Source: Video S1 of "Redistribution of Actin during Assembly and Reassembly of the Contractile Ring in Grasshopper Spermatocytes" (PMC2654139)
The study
The authors use a fine glass microneedle to rearrange the spindle in living, flattened spermatocytes of the grasshopper Melanopus femurrubrum, kept in primary culture under oil, and ask how spindle microtubules relate to the delivery of actin to the contractile ring.

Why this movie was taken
It is the live record of the spindle-collapse experiment. After anaphase onset, the two spindle poles were pushed together with the needle, bringing the separating chromosomes back together. One field, digitally enhanced polarization microscopy, greyscale, no fluorescent label; actin is not shown. Contrast comes from the cell's own structures: the paper describes spindle microtubules as black fibers, and chromosomes and the mitochondria associated with the spindle are also visible. Parts of neighbouring cells are in view. No clock or scale bar is printed; the frame interval is not stated. Whether the file begins before or just after the collapse is uncertain.

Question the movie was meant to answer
When chromosomes are kept from separating, what happens to the spindle microtubules, the mitochondria and the cell outline, and does the cell form any furrow, and if so where?

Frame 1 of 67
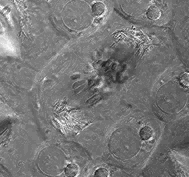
A grasshopper spermatocyte in meiotic division fills the centre. Its spindle microtubules attach to the chromosomes and draw the two sets toward opposite poles, while thread-like mitochondria line the spindle and are shared out with it. In normal division, microtubules between the separated sets help position an actin-myosin ring, which cuts the cell midway between the poles. Pushing the poles together after anaphase onset removes that central region. The experiment asks whether the remaining microtubules can still organise the cortex and place a furrow. Actin is unlabelled, so only its possible effect on cell shape can be read here.

The chromosomes now form one irregular group rather than two clearly separated sets. Some are crowded into a dark mass, with rod- and loop-shaped ones beside it. This fits a recent collapse, but early anaphase before the push cannot be excluded from one frame. The diffuse darkness around the mass is probably spindle microtubules. The two tangles of threads on opposite sides are probably mitochondria, still gathered at the ends of the spindle region. The cell has no furrow, as its border is broad and unpinched. Several neighbours have a round nucleus beside a compact sphere, probably the fused mitochondria (nebenkern) of early spermatids, so they have already finished meiosis.

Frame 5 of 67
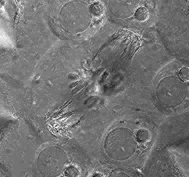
The spindle appears to be reorganising its mitochondria while the chromosomes stay together. The tangled threads on both sides straighten and reach inward, and by now several lie parallel, pointing at the chromosomes. On the far side, a long strand runs from the mitochondrial cap almost to the chromosome group. Both clusters respond over the same few frames, so the mitochondria are probably being drawn out along surviving or regrowing microtubules, by motors or by microtubule growth. Elastic recovery after the needle's push could also straighten them.

The chromosomes show no renewed separation into two sets. Rods and loops still lie side by side, and some in the dark mass have become distinct, through slight rearrangement or a focus change. The smooth dark zones between chromosomes and mitochondria are probably dense with microtubules, but their polarity, and where the displaced poles lie, cannot be read here. The cell has formed no furrow; its border only becomes fainter, probably through focus or flattening.

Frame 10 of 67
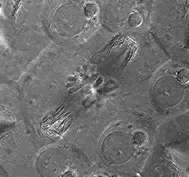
The spindle's microtubules now seem to hold the mitochondria in order on two opposite sides of the chromosomes. Last interval's straightening continues gradually until both clusters become compact, parallel bundles. On the far side, the mitochondria line the flanks and outer end of a smooth dark zone but stay out of its interior, so that zone is probably packed with aligned microtubules that exclude organelles. The mitochondrial caps keep roughly their distance from the chromosomes, so this is alignment rather than spindle elongation. Order that keeps improving favours microtubule growth or bundling over simple elastic recoil.

The chromosomes remain one rosette, with many arms splayed outward from a bright centre. Anaphase arms normally trail behind their kinetochores, so the collapsed poles may lie in that centre, with microtubules growing outward toward the mitochondria; the poles themselves are not resolved. The cell border, now clearer, is smooth and angular with no inward pinch, so any cortical signal has not yet produced visible contraction.

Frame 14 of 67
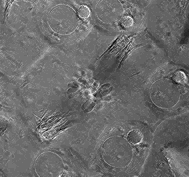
The microtubule arrays on both sides of the chromosomes keep combing the mitochondria into line rather than pulling the chromosomes apart. On the far side, the rounded mitochondrial cap becomes a straight, parallel bundle whose threads now cross the outer part of the smooth zone; only the part next to the chromosomes stays clear of them. Much of this change came in one step early in the interval, when organelles in neighbouring cells also changed focus, so it probably shows another depth of the spindle rather than fast transport. The later narrowing was gradual, and probably reflects microtubules bundling or motors drawing mitochondria along them.

A few threads now splay from both bundles, and one isolated thread lies in the cytoplasm off the main axis, pointing roughly at the chromosomes. These are probably mitochondria on microtubules outside the main arrays, though the tracks are not resolved.

The chromosomes stay in one rosette; their arms look shorter and more beaded, mainly since the same focus step. Neither bundle clearly moves away from them. The cell border still has no furrow, so microtubule order has improved without visible cortical contraction.

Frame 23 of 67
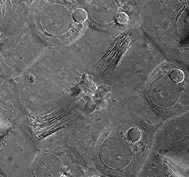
The spindle's mitochondria are now advancing into the microtubule-rich zone on the far side of the chromosomes, so their exclusion near the chromosomes was at least partly temporary. Threads that had filled only the outer part of the smooth zone there reach inward over many frames, until long, parallel mitochondria occupy most of its length. This steady change favours real sliding or stretching along aligned microtubules, probably driven by motors, over a focus shift alone. The near-side bundle does not advance inward: it keeps about the same length and its distance from the chromosomes, while its outer end comes up against the cell border. A smooth strip remains beside the chromosomes, darker on the near side, so microtubules probably still link the chromosomes to both bundles.

The chromosomes stay together, but their distinct arms and loops blur into a lumpier, more continuous mass. They may be clumping or starting telophase decondensation despite failed separation, although focus could soften their outlines and no nuclear envelope is visible. The cell border shows no clear inward pinch: the microtubule arrays continue maturing without a visible furrow.

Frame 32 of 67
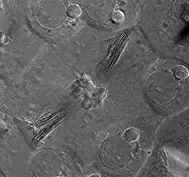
The microtubule arrays on both sides of the chromosomes are probably bundling more tightly, because their mitochondria draw together sideways. On the far side, the blunt outer end narrows progressively to a point that extends a little toward a corner of the cell, so the bundle also lengthens modestly, while a smooth dark zone remains at its inner end. The near-side bundle turns slightly and its outer end forks, one strand diverging toward the cell border. Mitochondria there may follow microtubules that fan out near the cortex, or be deflected by the border itself.

The chromosomes lose most of their projecting arms and gather into smooth, rounded lobes. Their edges are now crisp, so clumping explains last interval's blurring better than focus alone. This resembles telophase coalescence, suggesting the cell cycle is advancing although the sets remain together; no nuclear envelope can be identified.

The cell still shows no convincing furrow. Small shifts of its border are accompanied by movement and focus changes in neighbouring cells, so they are not evidence of contraction.

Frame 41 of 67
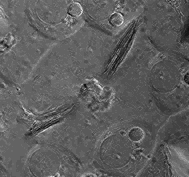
The microtubule arrays now appear to be drawing the far mitochondria into a longer, tighter cable. Frayed threads join the far bundle first; it then slims and lengthens by roughly a third, growing at both ends and becoming nearly spindle-shaped. Because its inner end approaches the chromosomes while its outer tip reaches deeper into the cell corner, the mitochondria are probably sliding past one another or stretching along microtubules, rather than moving as a block. The near-side bundle gradually swings, and its inner threads come close to the chromosomes. Its outer fork stays splayed at about the same width, with microtubules fanning out there or the cortex deflecting them.

The chromosomes remain one lobed mass and still show no nuclear envelope. Smooth dark strips, probably microtubule-rich, narrow but persist between them and both bundles.

Late in the interval the cortex on one flank of the near bundle starts moving inward: the cell border there swings toward the bundle's outer end, its nearer part moving most. The cell corner also looks narrower around the far bundle's tip. Both could be early contraction, but neighbouring cells' borders shift too, so I would not yet call either a furrow. No furrow cuts across the chromosomes.

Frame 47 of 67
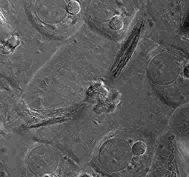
The chromosomes and both mitochondrial bundles still behave as one connected structure. The chromosome mass drifts gradually away from the near bundle's outer end and roughly sideways to the far bundle, and the far bundle shifts sideways with it, keeping almost the same length while slimming and gathering its frayed inner end into a compact tip. The near bundle's outer end stays in its corner while its inner threads follow the chromosomes, so this bundle lengthens, thins and turns. Microtubules probably link it to the chromosomes, letting mitochondria slide or stretch along them. Flow of the surrounding cytoplasm, or pressure from neighbours, could add to the drift.

Smooth dark strips, probably microtubule-rich, remain between the chromosomes and both bundles.

The chromosomes stay lobed, with no visible nuclear envelope. On one flank of the near bundle the cell border keeps moving steadily inward, its end by the bundle travelling frame after frame toward the bundle's middle. The cell also narrows around the far bundle. Such persistent, local movement makes cortical contraction more plausible, but neighbours also shift and press on these borders. No furrow crosses the chromosome region.

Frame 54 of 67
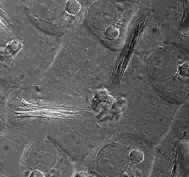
The cortex now appears to be contracting beside both mitochondrial bundles. On one flank of the near bundle the cell border continues its steady inward movement and now points at the bundle's outer half, while on the opposite flank no border is yet distinct. On the outward flank of the far bundle a curved border becomes visible midway through the interval and now meets the bundle's side, partly outlining the cell corner beyond it as a lobe. These are plausible early furrows across the bundles rather than through the chromosomes. A neighbouring cell has moved into the indentation beside the far bundle, so it may be pushing there or simply filling the space a furrow makes.

The microtubule arrays keep straightening the mitochondria. The near bundle swings and its fork largely closes, leaving nearly parallel threads. The far bundle keeps about the same length while the gap between it and the chromosomes widens slightly. The chromosomes' drift turns rather than stops, now carrying them away from the far bundle, so simple steady pulling toward that side is unlikely; shifting tension or cytoplasmic flow fits better.

The near bundle brightened slightly as it turned in the polarized light, then abruptly as much of the field changed brightness. Neither this nor the fading dark strip beside it therefore shows microtubule loss.

The chromosome mass becomes knobbly, possibly decondensing, without a visible nuclear envelope.

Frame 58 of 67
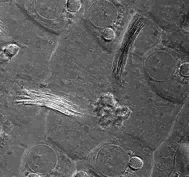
The cortex now appears to be furrowing across the near mitochondrial bundle, well away from the chromosomes. The border that has been moving inward on one flank reaches the bundle's middle, while on the opposite flank a border becomes distinct and meets the bundle at almost the same level, its tip already splitting into a narrow V. The bundle, nearly straight before, bends progressively where these borders converge, so its outer half lies beyond the furrow. This matched position strengthens the case for contraction over neighbour pressure alone. Microtubules along the bundle are probably directing contractile material to this cortex, a role normally filled by the midzone, though actin itself is unseen.

The bundle's threads remain continuous and broad through the bend, so the furrow has not cut them.

The far bundle also curves gently where borders press close on both flanks. On its outward flank the border that recently appeared persists, running from the bundle to the neighbouring cell with a rounded lobe of the cell beyond it, consistent with a second furrow. The neighbour pressed against it makes this less certain.

The chromosomes drift slightly away from the far bundle, while the near bundle's inner end keeps pace with them. They stay one knobbly mass with no furrow through it.

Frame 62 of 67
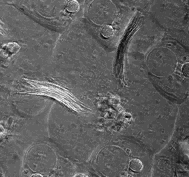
The cortex is deepening the furrow across the near mitochondrial bundle, now mainly from one flank. The V-shaped cleft there lengthens with its tip against the bundle, and one arm continues around the bundle's outer half as the edge of an increasingly distinct rounded lobe. A rounded, chromosome-free lobe is hard to explain by neighbour pressure alone and fits contraction guided by the bundle's microtubules. The bundle arches progressively away from the cleft, probably pushed by the ingressing cortex, but its mitochondria cross uncut. The border on the opposite flank, which had come inward to this level, now fades close to the bundle, so whether it advances further cannot be seen.

The far bundle bends more and tightens where borders close in from both flanks. The border on its outward flank still runs from this bend to the neighbouring cell, with the lobe beyond it; its persistence at the bend strengthens the case for a second furrow. Inner threads of both bundles extend toward the chromosomes, perhaps sliding along microtubules or squeezed inward.

The chromosome mass loosens into patchy clumps, consistent with decondensation, though focus may contribute. No nuclear envelope is evident, and no furrow crosses the chromosomes.

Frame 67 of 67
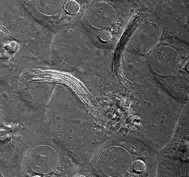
The cortex now outlines a rounded, chromosome-free lobe beside each mitochondrial bundle, so the cell appears to be furrowing at two places away from its chromosomes. At the near furrow, the two arms of the cleft waver, then in the last frame lie together as one straight border from the bundle to the lobe's edge, perhaps because lobe and main cell body press together; that frame is a larger step than the others, so focus or a longer interval may contribute. The bundle arches further, yet its threads cross uncut, so division is incomplete here.

Beside the far bundle, the border that had been visible for many frames still runs from the bend to the neighbouring cell, and the lobe beyond it now has its clearest outline. A border this persistent, meeting a bend in the bundle, makes a second furrow likely, although neighbours touch it on both flanks.

The near bundle's inner threads now fan out to the edge of the chromosome mass, which stays loose and undivided, with no clear nuclear envelope. Separated chromosomes therefore seem unnecessary for furrowing; the microtubule arrays probably guide contractile material to the cortex beside them, although actin is unseen.

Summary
Spindle microtubules normally separate chromosomes, distribute mitochondria and, between the separated sets, help position an actin-myosin ring. Here the chromosomes already form one group at frame 1, consistent with a recent collapse. Tangled mitochondria on opposite sides straighten by frame 5 and become parallel bundles by frames 10–14, probably along growing or bundling microtubules. The far bundle slims, advances toward the chromosomes and lengthens mainly by frame 41; the near bundle lengthens mainly afterwards. The chromosomes coalesce into a lobed mass by frame 32. From about frame 38 the cell border on one flank of the near bundle moves steadily inward, reaching the bundle by frame 58. A V-shaped cleft opens on the opposite flank from frames 55–57 and outlines a chromosome-free lobe at frames 61–67. A border also meets the outward flank of the far bundle from about frames 50–53 and persists to the end, with a second lobe beyond it. The chromosomes loosen from about frames 54–62 but never separate. Both bundles bend yet remain uncut, so division is incomplete when the movie ends. The frame interval is unknown, so these times cannot be converted to minutes.

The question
The movie answers this partly. It clearly shows the mitochondria reorganising into two long bundles (frames 5–41) and the cell furrowing away from its unseparated chromosomes (near bundle, frames 55–67). No furrow crosses the chromosomes. A second furrow across the far bundle is likely (frames 53–67) but less certain, because neighbours touch it on both flanks. Spindle microtubules probably persist or regrow as two bundled arrays, but I infer this mainly from mitochondrial alignment and smooth dark zones. The study's movie of a folded spindle similarly shows one mitochondria-lined bundle crossed by a furrow that leaves a chromosome-free lobe, which supports guidance by the bundle. Actin delivery is not shown here, and completed division is not seen. In another of the study's movies, cortical actin flows away from a collapsed spindle, so clearing of actin elsewhere could help place these furrows too.

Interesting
1. Each mitochondrial bundle roughly doubles in length (frames 14–67), the far one mostly by frame 41 and the near one mostly after it. Mitochondria may slide past one another or stretch along microtubules. The lengthening is fairly certain, the mechanism is not. Photobleached marks on labelled mitochondria, with kinesin or dynein inhibition, could distinguish sliding from stretching.

2. The two flanks of the near furrow act at different times: one border moves inward slowly from about frame 38 to 58, then a cleft opens and deepens on the other flank as the bundle arches away from it (frames 55–67). Contractile material may gather unevenly, or neighbour contact may restrict one flank. The sequence is fairly certain, but the first border fades near the bundle after frame 58. Imaging myosin and actin through depth, in isolated cells, would test this.

3. The chromosomes coalesce and then loosen without separating (frames 23–67), suggesting that meiotic exit continues despite the collapse. The texture change is clear; decondensation is only probable, because no nuclear envelope appears. Chromatin and lamin markers, compared with unmanipulated cells, would show whether telophase timing is normal.

